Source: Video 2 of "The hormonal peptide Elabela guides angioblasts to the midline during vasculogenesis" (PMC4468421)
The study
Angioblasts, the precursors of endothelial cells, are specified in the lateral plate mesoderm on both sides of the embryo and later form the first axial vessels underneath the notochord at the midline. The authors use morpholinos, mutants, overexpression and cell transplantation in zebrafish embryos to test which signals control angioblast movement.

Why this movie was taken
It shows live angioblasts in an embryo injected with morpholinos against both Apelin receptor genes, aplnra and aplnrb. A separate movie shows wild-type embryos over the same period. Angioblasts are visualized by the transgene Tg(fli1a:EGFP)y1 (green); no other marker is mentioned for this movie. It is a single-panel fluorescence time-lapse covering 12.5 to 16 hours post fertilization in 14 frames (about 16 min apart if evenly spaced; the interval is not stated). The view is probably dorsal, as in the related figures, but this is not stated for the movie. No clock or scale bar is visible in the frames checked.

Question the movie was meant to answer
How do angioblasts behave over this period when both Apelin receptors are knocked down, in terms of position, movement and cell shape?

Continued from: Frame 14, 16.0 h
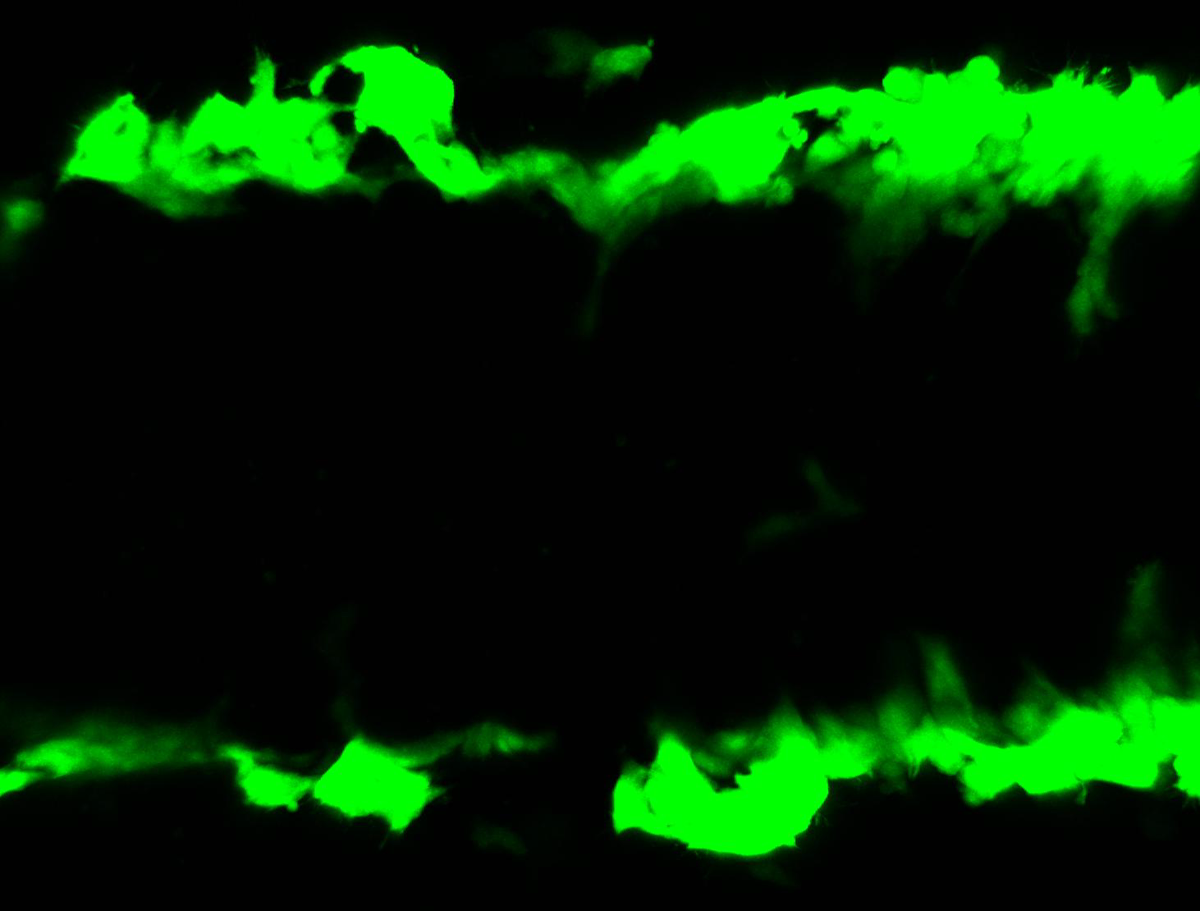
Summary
Angioblasts arise in the lateral plate mesoderm and normally migrate medially to build the axial vessels beneath the notochord. Here both Apelin receptors, which bind Apelin and Elabela/Toddler, are targeted. At 12.5 h the cells form two lateral stripes of mostly rounded cells, some with fine protrusions. From 13.0 to 14.7 h they become angular, extend and retract processes, and exchange contacts, mainly along or within the stripes. GFP brightens throughout, which fits continued reporter accumulation. One faint free cell, first distinct at 13.6 h, approaches the midline and then slows by 14.7 h. Dim cells along the medial edges reach inward more from about 14.4 h, and by 16.0 h several long projections exist, still attached to the stripes. The bulk of both stripes ends lateral. In the wild-type movie, angioblasts begin reaching medially at 12.5 to 13 h and most have gathered around the midline by about 15 h. The knockdown cells therefore keep working motility and some medial polarity, but rarely move their bodies medially. Aplnr signalling probably helps convert probing into directed migration, directly or through surrounding tissue.

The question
With both receptors targeted, the angioblasts stay in two lateral stripes and do not gather at the midline (compare 12.5 and 16.0 h). By 16.0 h about 2% of the labelled area in the dense region lies in the central half of the space between the stripes, against over 90% in the wild-type movie. The cells are not immobile: they change from rounded to angular or elongated, form clusters, and extend short-lived processes (13.6 to 15.2 h). Medial projections lengthen late (15.2 to 16.0 h), but their cell bodies mostly remain behind, and only one faint, unidentified cell travels far medially. The movie answers the descriptive question clearly for position and partly for movement and shape, because saturated GFP hides cell boundaries. One embryo of each kind cannot show how much comes directly from receptor loss in angioblasts; Aplnr also guides mesoderm during gastrulation (PMC9473572), so mutants, morpholino controls and cell transplants are needed.

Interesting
1. Medial reaching comes mostly from dim cells at the stripe edges. The first wild-type cells to reach the midline are also dim, so this is not specific to the knockdown. They could be a distinct or younger subset, or simply deeper and out of focus. Confidence is moderate for the pattern, low for the cause. Volumetric imaging with a nuclear angioblast reporter and cell tracking would separate these.

2. One stripe closes its lengthwise gap by about 15.5 h, while the other keeps its gap, and some clusters in the closed stripe surround small openings. Angioblasts may begin assembling cords without reaching the midline. Confidence is high for the closure, low for vessel assembly. Later imaging with junction and lumen markers, in aplnr double mutants too, would test it.

3. Faint fli1a:EGFP-positive cells lie outside the stripes. One nears the midline and grows two arms. Others appear lateral to the stripes, on one side from about 14 h and on the other from about 15.5 h; similar lateral cells appear in the wild-type movie, so they need not result from receptor loss. The medial one could be an angioblast with residual receptor, and any of them another lineage or late reporter onset. Confidence in their identity is low. Photoconversion lineage tracing, a myeloid marker and mutant cell transplants could decide.

